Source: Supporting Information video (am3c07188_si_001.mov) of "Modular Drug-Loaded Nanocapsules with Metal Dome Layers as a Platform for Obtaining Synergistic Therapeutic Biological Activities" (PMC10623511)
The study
The authors make PLGA polymer nanocapsules of about 100–150 nm, load them with a drug or dye, half-coat them with iron, gold or copper, and test each version in a different biomedical model. The iron-coated version is ferromagnetic.

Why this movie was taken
It belongs to the iron part. MDA-MB-231 human breast cancer cells were incubated with iron-coated nanocapsules for 4 h, then seeded in agarose-coated wells of a 96-well plate to form a multicellular spheroid. The spheroid was imaged in the well on an inverted microscope, with a magnet near the well wall. The image is a single greyscale panel that appears to be brightfield, so no colour or fluorescent marker is shown. No clock, scale bar or label is visible in the two frames supplied, and frame interval and scale are not stated. Also not stated: where the magnet is relative to the view, when it is placed or moved, the spheroid's age, and what these nanocapsules carried.

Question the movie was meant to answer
Does a spheroid made with iron-coated nanocapsules respond to an external magnet, and if so, how?

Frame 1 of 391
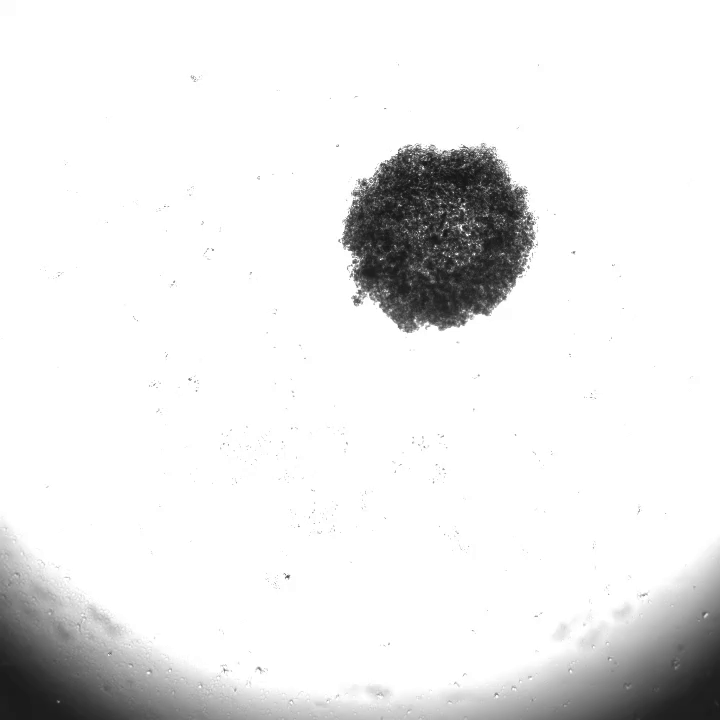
MDA-MB-231 breast cancer cells have gathered here into one multicellular spheroid, because agarose gives their integrins little to grip and leaves the cells to hold on to one another. In other work this mesenchymal-like line, which has little E-cadherin, tends to form loose aggregates held largely by integrins and matrix. The rim fits that: rounded cells stand out individually, the outline is lobed and notched, and a small tag of cells clings to one flank. The mass blocks most of the light but transmits more near its middle, so it may be a flattened, disc-like aggregate rather than a full sphere; a necrotic core cannot be inferred from this.

During the 4 h incubation the cells probably took up iron-coated capsules by endocytosis or bound them at their surface. The capsules are too small to resolve, and cell thickness alone could explain the darkness. The experiment asks whether a magnet's pull on this iron, passed through membranes and cell–cell contacts, can move the whole aggregate, or instead deforms it or strips cells away.

For now the spheroid is intact and lies away from the visible well edge, with sparse specks, perhaps stray cells or debris, around it. One frame cannot show whether it is already moving.

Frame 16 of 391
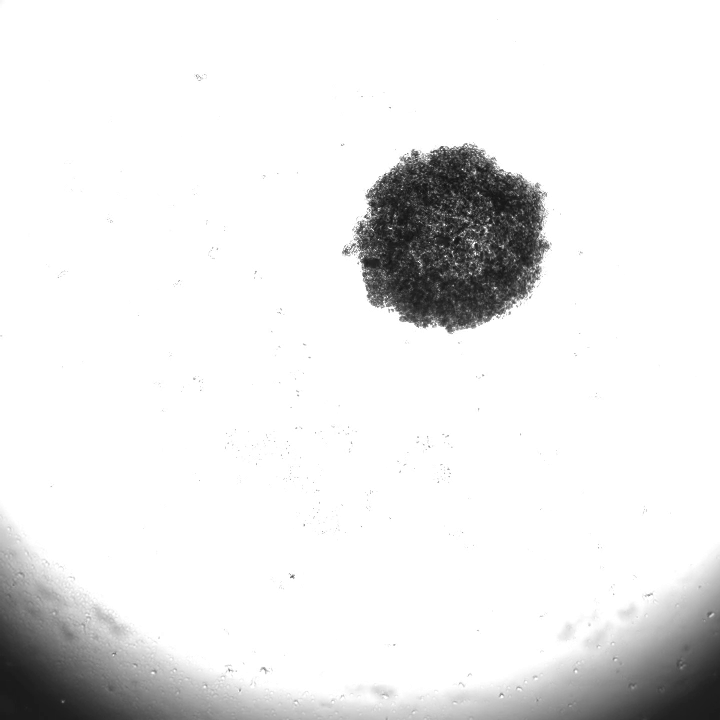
The spheroid is turning nearly as one body on the agarose floor. The attached cell tag and the notch in the opposite rim both swing about 30° clockwise, at a fairly steady pace, while the outline largely keeps its shape. Debris and the well edge shift together, so part of the sideways movement is field drift; the spheroid's own displacement is only a few percent of its diameter, with no clear approach to the visible wall.

Cell–cell and matrix contacts evidently carry the load, since the tag stays attached. A dark patch beside it does not keep pace, so wholly rigid rotation is not proven. Magnetic torque on unevenly distributed iron is a plausible cause, perhaps with an off-centre pull, and weak grip on agarose would permit turning. Fluid flow remains possible: still debris may simply be stuck to the floor. In other work, some spheroids rotate by their own migration, but without a frame interval or control this movie cannot separate these explanations.

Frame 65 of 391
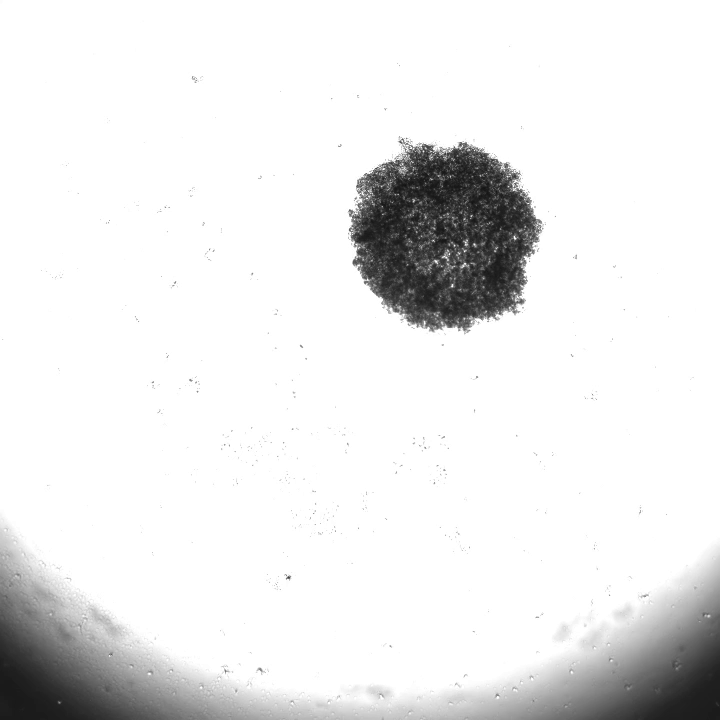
The spheroid keeps turning clockwise almost in place. The cell tag sweeps about 70–75° more, from one flank to near the top of the outline, and the rim notch turns by a similar amount. The lighter interior turns too, so the cells rotate together rather than a surface layer sliding over the core. The tag stays attached and the outline holds, with no visible stripping: cell–cell and matrix contacts transmit the load.

The dark patch lags so far that a pale rim lobe has passed it. It is therefore probably a loosely held clump or material above or below the spheroid, which weakens it as evidence against rigid rotation.

Turning slows over the last third of the interval, with little displacement relative to the debris. That suits a torque more than a net pull, perhaps iron magnetisation nearing alignment with the field, but friction, fading flow or a moved magnet could also slow it. If the magnet is fixed, sustained turning well beyond 180° would argue against simple alignment.

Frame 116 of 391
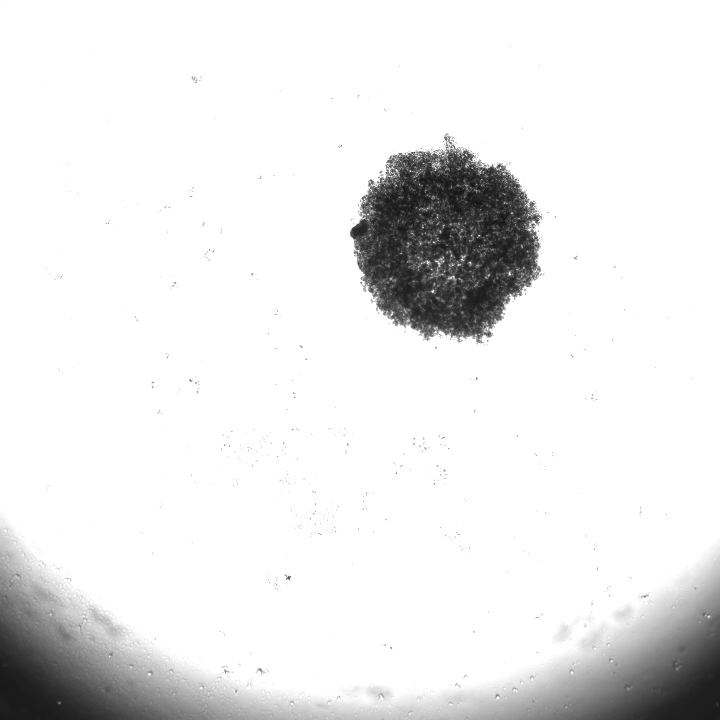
The spheroid's rotation runs down, pauses and then just begins to reverse. The tag and rim notch turn together clockwise by about 27° more, for a total of roughly 132°, hold still for a few frames around frame 107, and by the end have swung back by 2–3°. The spheroid also shifts about 4% of its diameter toward the visible well edge while the debris stays still, so this is true but small movement. Stopping short of 180° fits iron nearing alignment with a fixed field, but a turn back does not follow from friction or fading flow alone. A moved magnet is probable if the backward turn continues; reversed flow or recoil of an adhesive contact would look similar.

The dark clump now projects beyond the rim as a compact, opaque body. It hardly moves while the cells turn past it, which supports it being loosely held outside the cohesive mass. It could be capsule aggregate held by the magnet, but dead cells or debris caught on the agarose are equally possible.

The tag stays attached and the outline keeps its shape, so cell–cell and matrix contacts still hold the aggregate together, with no visible stretching toward one side.

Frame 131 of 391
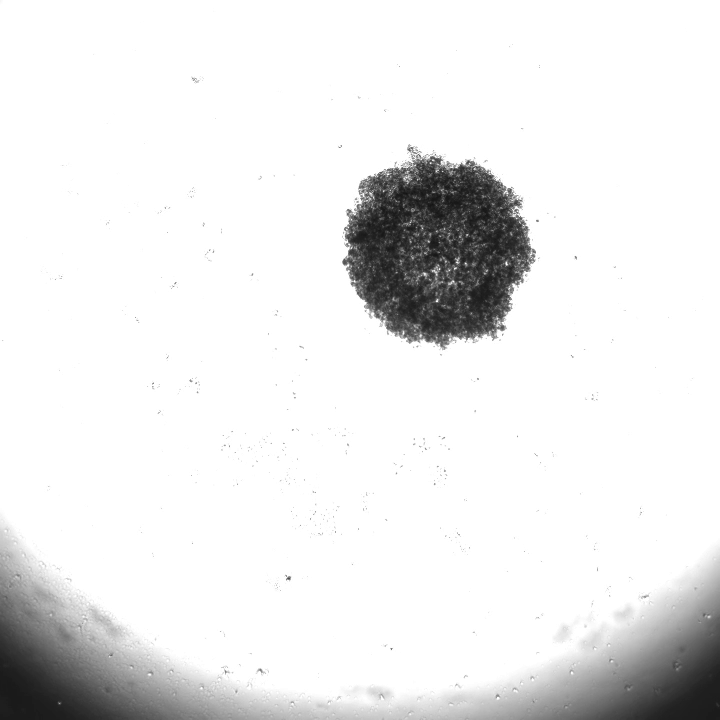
The spheroid's reversal takes hold. It turns counterclockwise slowly at first and then faster past mid-interval, with the tag, rim notch and neighbouring lobe all swinging back together by about 15°. It also shifts roughly 6% of its diameter, sideways and toward the visible well edge, past still debris. The outline and tag persist, so the cells' contacts still carry the load as one body.

A body this small in medium is strongly damped and should not overshoot and swing back by inertia. Reversal therefore needs a changed torque, which weakens the earlier reading of simple alignment with a fixed field, and fading flow or friction alone would not do it. The magnet was probably moved, changing the pull on unevenly distributed iron; reversed flow or recoil of an adhesive tether remain possible.

The dark clump moves toward the well edge about as far as the spheroid's centre does, but only about a third as far as the rim that slides across it. It is therefore shifting with the aggregate without turning with it: probably a loose body pushed or dragged above or below the cells, though a shared magnetic pull is possible.

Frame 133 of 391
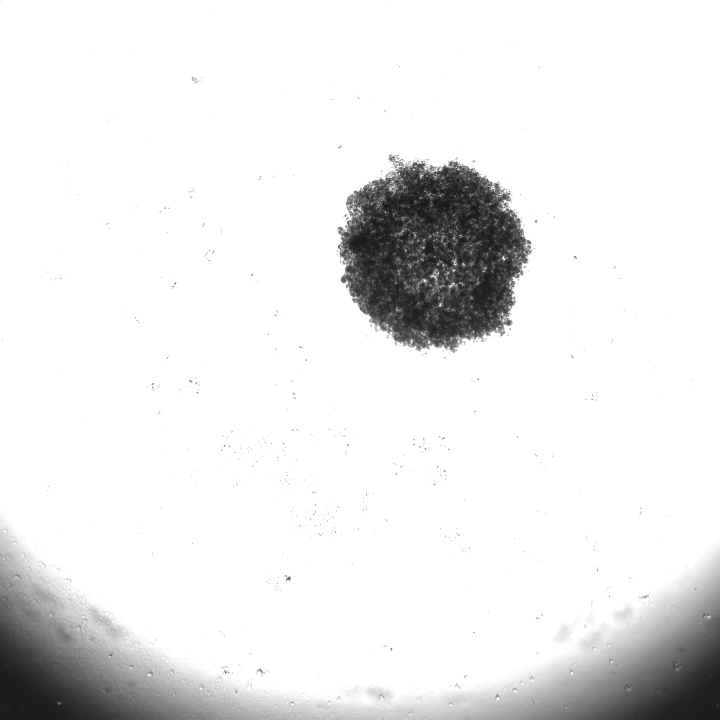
The spheroid continues its counterclockwise turn and travel as one body. Between these two frames it turns by about 8° and moves about 3% of its diameter obliquely toward the visible well edge. The tag, the rim lobes and pale patches in the interior all turn together without obvious stretching, so cell–cell and matrix contacts still pass the load through the whole mass.

This is a large step for so few frames, about three times the average over the preceding interval, but it rests on one repeated image followed by one jump. Steps as large occur elsewhere in the unevenly timed playback. Travel per degree of turn also stays the same as just before, so a short gap in recording explains the jump at least as well as a sudden stronger pull or a loss of grip on the agarose. What the step does show is that turn and travel stay coupled. An off-centre pull on unevenly distributed iron would give that, as would turning about one gripped patch; flow is still possible, since the unmoving debris may be stuck.

The dark clump shifts about as far as the spheroid's centre, but less than half as far as the neighbouring rim. It still travels with the aggregate without turning with it.

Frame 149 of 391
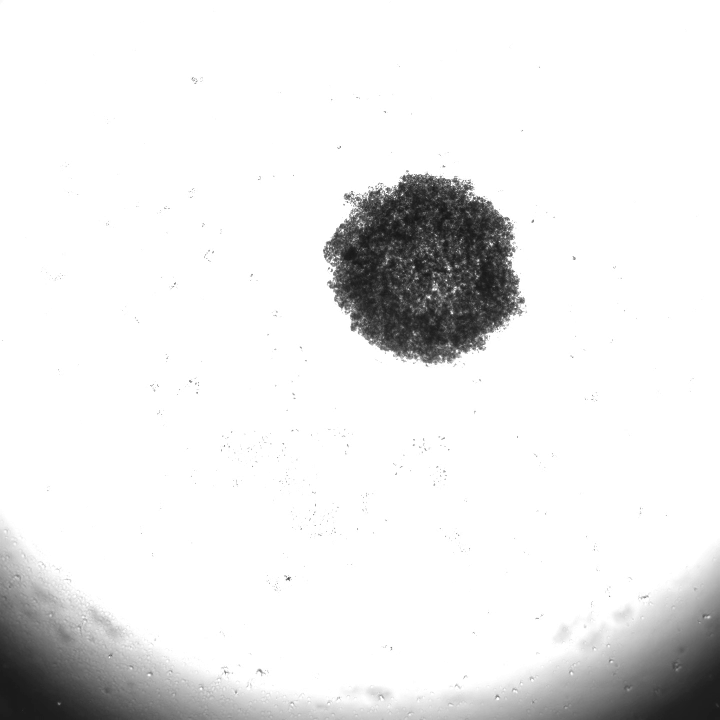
The spheroid keeps turning counterclockwise and travelling toward the visible well edge. The tag and rim notch swing back together by about 24°, slowing in the last third, for a total reversal of nearly 50°. The spheroid also travels about 9% of its diameter, sideways and toward the edge, past almost still debris.

Turn and travel belong to one motion: since the reversal took hold, the mass has swung about a nearly fixed place on the floor, a little under half a radius from its centre. One patch of cells or matrix gripping the agarose could act as such a pivot, and so could an off-centre pull balanced by drag. Recoil of an adhesive tether could begin such a turn and would slow, but alone it poorly explains so much turning and travel; a moved magnet remains probable and flow possible.

The dark clump shifts nearly as far as the spheroid's centre, yet the pale rim lobe sweeps over it. It may be dragged along without rotating, or share a magnetic pull or flow. The tag and outline persist, so the cells' contacts still carry the load.

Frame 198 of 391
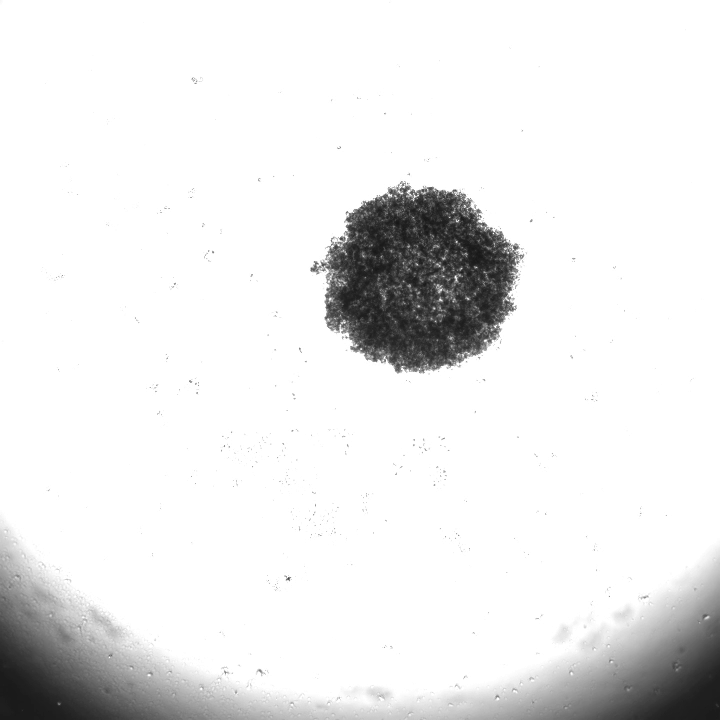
The spheroid keeps turning counterclockwise while its travel almost stops, so torque now dominates over net pull. The tag, the rim notch and the pale rim lobe all swing by about 37°, undoing in total roughly two-thirds of the original clockwise turn. Turning slows towards mid-interval, then holds or slightly quickens. The spheroid shifts about 5% of its diameter toward the visible well edge, nearly all in the first third, past still debris.

Turning that outlasts travel weakens tether recoil further, since recoil should die away. Uneven iron following a re-oriented field could produce it, while friction or a concave agarose floor, if present, holds the spheroid in place. Uniform flow would carry the spheroid along, but a local swirl, or slow rotation driven by the cells themselves, is not excluded.

The tag stands out from the rim yet stays attached, and interior pale patches turn with the edge, so cell–cell and matrix contacts still bind the mass. The dark clump can no longer be told apart confidently from the dark rim.

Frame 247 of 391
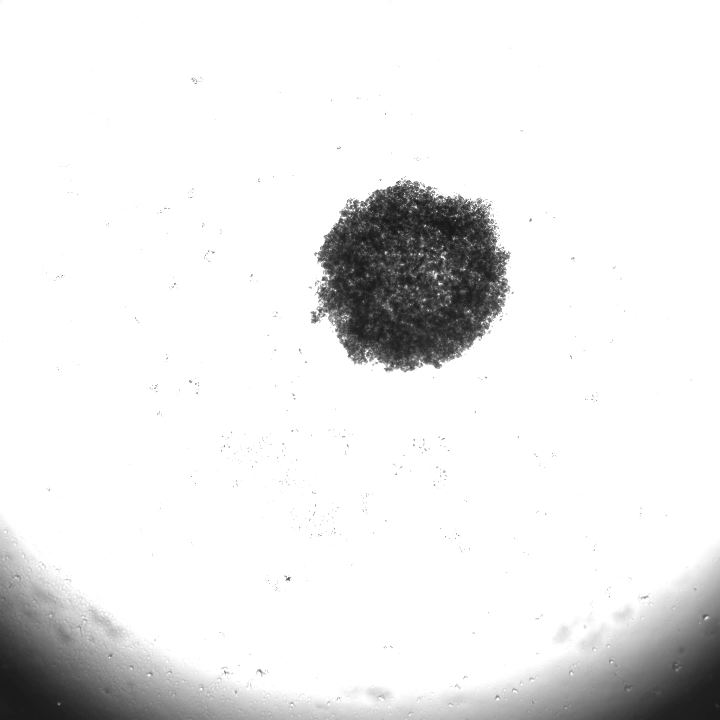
The spheroid keeps turning counterclockwise but more slowly, and it has started travelling again. The tag and rim notch swing together by about 29°, at a nearly steady pace roughly a fifth below the preceding average. The reversal now totals about 116°, close to cancelling the original clockwise turn. The spheroid also drifts steadily sideways by about 5% of its diameter past still debris, without coming closer to the visible well edge.

Renewed travel shows that friction or a concave floor was not pinning the spheroid, so torque dominated only temporarily. Steady slow motion fits a persistent drive, perhaps an off-centre magnetic pull on uneven iron whose direction has shifted, though gentle flow or cell-driven rotation could look similar. A twisted tether could unwind back toward the start but should lose speed; turning well past the starting orientation would weaken that idea further.

The tag and lobes persist, so cell–cell and matrix contacts still hold, with no visible shedding or stretching.

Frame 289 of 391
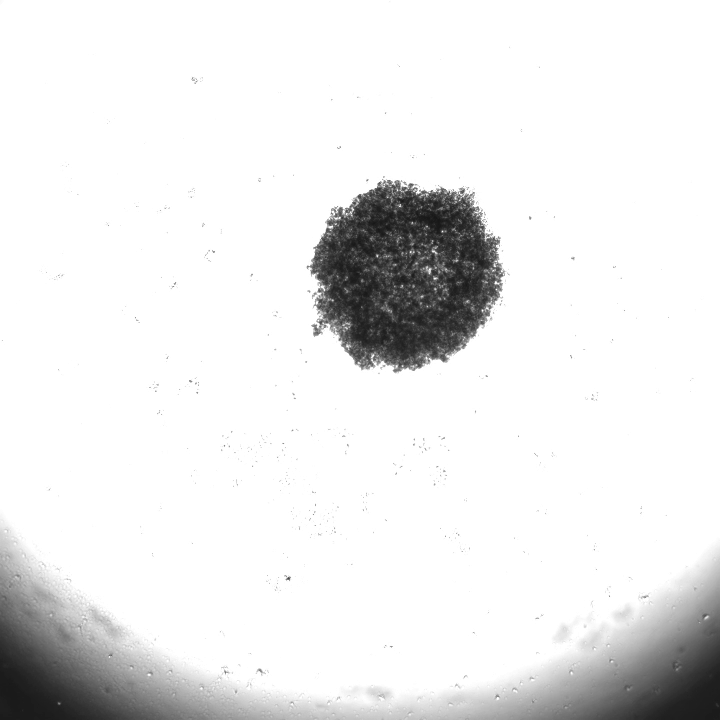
The spheroid's counterclockwise turn runs down, stops, and gives way to a second clockwise turn. The tag, the upper rim notch and its neighbouring lobe turn together by about 13°, slow to a halt around frame 278, then swing back by about 4° over the last ten frames. The spheroid also drifts about 4% of its diameter sideways past still debris, mostly in the first two-thirds and no closer to the visible well edge; once the turn reverses, it begins to move back.

At its furthest, the reversal roughly cancels the original 132° turn, leaving the spheroid within about 3° of its starting orientation. An unwinding tether therefore remains possible for the slowdown, but passive recoil in damped medium should stop rather than turn back. A second change of direction needs a new torque: probably a magnet moved again, acting on uneven iron, though changing flow could do the same. Steady cell-driven rotation fits less well.

The tag stays attached and the outline holds, so the cells' contacts transmit torque in both directions without visible shedding.

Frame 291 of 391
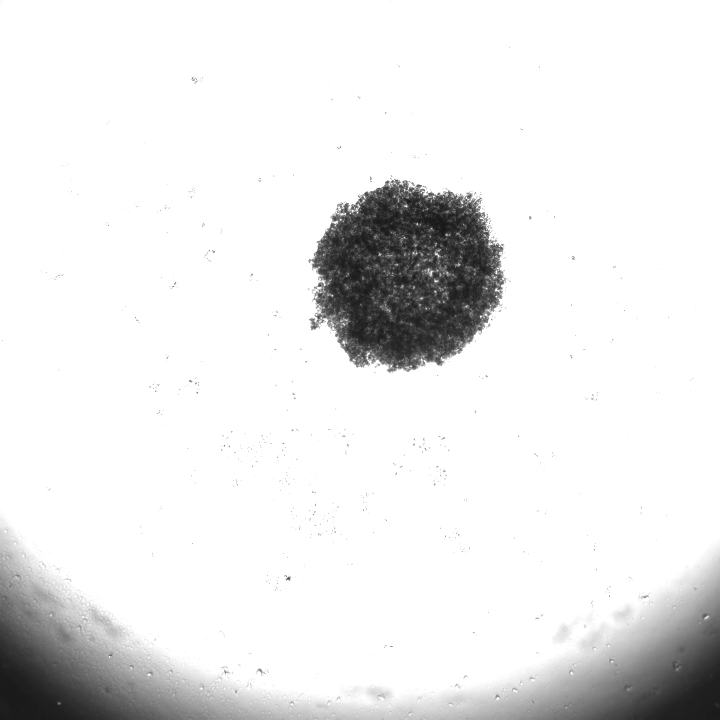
The spheroid's second reversal is now clear: its clockwise turn continues. The tag, the lobes around the rim and the pale interior spots all swing by about 4° between these two frames. The cells therefore still turn as one mass, with contacts carrying the load and no visible shedding.

The step is larger than the pace just before, but it is one jump after a repeated image, so a short gap in recording could account for it; a real acceleration is not shown. The centre moves less than 1% of its diameter, roughly half as much travel per degree as in the first reversal, so this turn is closer to a spin in place. A passively unwinding tether should not re-wind, so that idea weakens; a re-oriented magnet acting on uneven iron remains probable.

A loose speck just outside the upper rim moves with the rim while distant debris stays still. Medium dragged by the turning spheroid, or a fine strand attached to it, could explain this, but so could a local swirl that drives it.

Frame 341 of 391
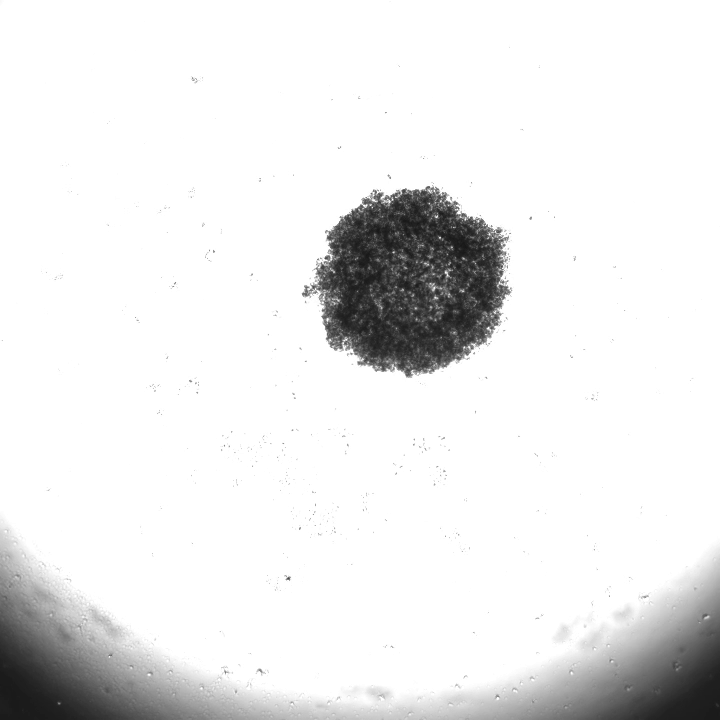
The spheroid keeps turning clockwise at a slow, fairly steady pace. The tag, the upper rim notch and the neighbouring lobe swing together by about 22° over fifty frames, without a clear halt and at about the rate at which this turn began before frame 289. The single larger step at 289–291 therefore left no lasting change in speed and was probably a matter of frame timing. The spheroid also travels about 4% of its diameter, sideways and toward the visible well edge, past still distant debris.

Slow, sustained turning with a little travel fits a weak, persistent drive, probably an off-centre magnetic pull on unevenly distributed iron; gentle flow or cell-driven rotation could look similar.

The loose speck beside the upper rim now moves only about half as far as the rim. That weakens firm attachment and suits medium dragged by the turning cells; a driving swirl fits less well but is not excluded.

The tag remains attached and the outline holds, so cell–cell and matrix contacts still carry the load.

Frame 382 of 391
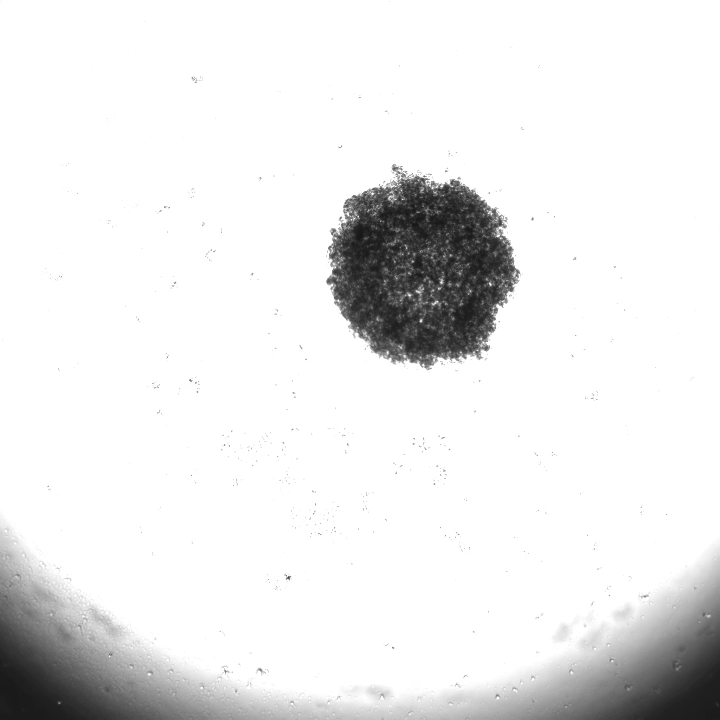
The spheroid's slow clockwise turn speeds up strongly, the clearest change of pace since the first reversal. The tag and the opposite rim lobe swing together by about 81° in forty-one frames, starting slowly, then turning about 2° per frame without stopping. This is four to five times the preceding rate. It is sustained over many steps, so a single recording gap cannot mimic it, though a changed frame interval could.

If the average frame timing is even, the drive has grown or friction has fallen. A magnet moved around unevenly distributed iron probably explains it. The centre also travels about 8% of its diameter, mostly in the last third, now away from the visible well edge, so any net pull has changed direction.

Loose specks near the rim follow at about two-fifths of the rim's pace and others farther out at about a fifth, while distant debris stays still. That fall-off fits medium dragged by the cells; a swirl driving the spheroid should carry nearby specks at least as fast, so this flow explanation weakens. The tag remains attached, so cell–cell and matrix contacts withstand this faster turning.

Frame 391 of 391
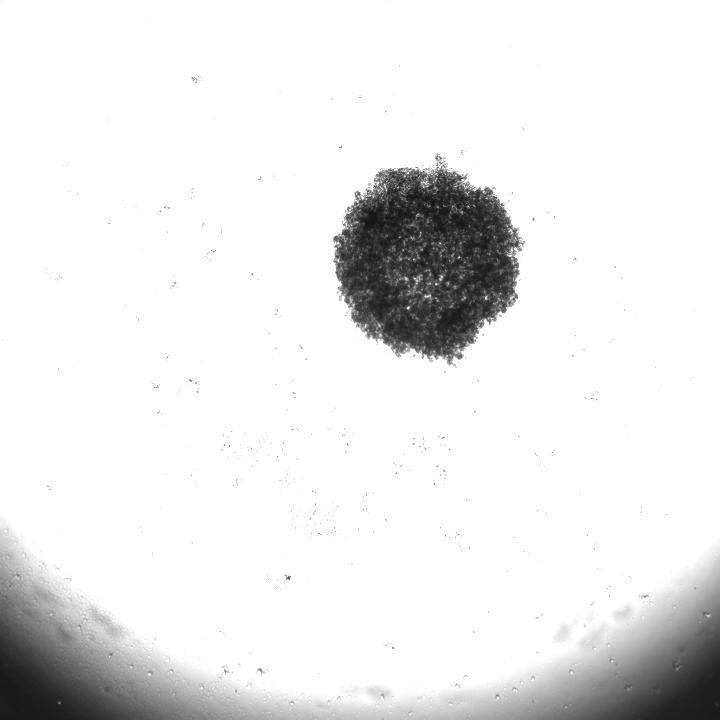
The spheroid is still turning clockwise as the movie ends, so the drive has not faded. The tag and the opposite rim lobe swing together by about 21° in nine frames, holding the preceding pace of about 2° per frame. The centre moves another 5% or so of its diameter away from the visible well edge, past still debris.

This turn now totals about 132°, bringing the spheroid about 3° past the orientation where the first one stalled, without slowing. That weakens alignment with a fixed field and suits a magnet still being moved around unevenly distributed iron, though flow is not excluded.

A dark patch inside the rim turns less than half as far as the neighbouring pale lobe. It may be the earlier loose clump, slipping above or below the cohesive mass.

Through both reversals, cell–cell and matrix contacts have kept tag and outline intact. The aggregate mainly rotates rather than deforming or shedding cells, but without a no-magnet or iron-free control, the movie cannot prove magnetic causation.

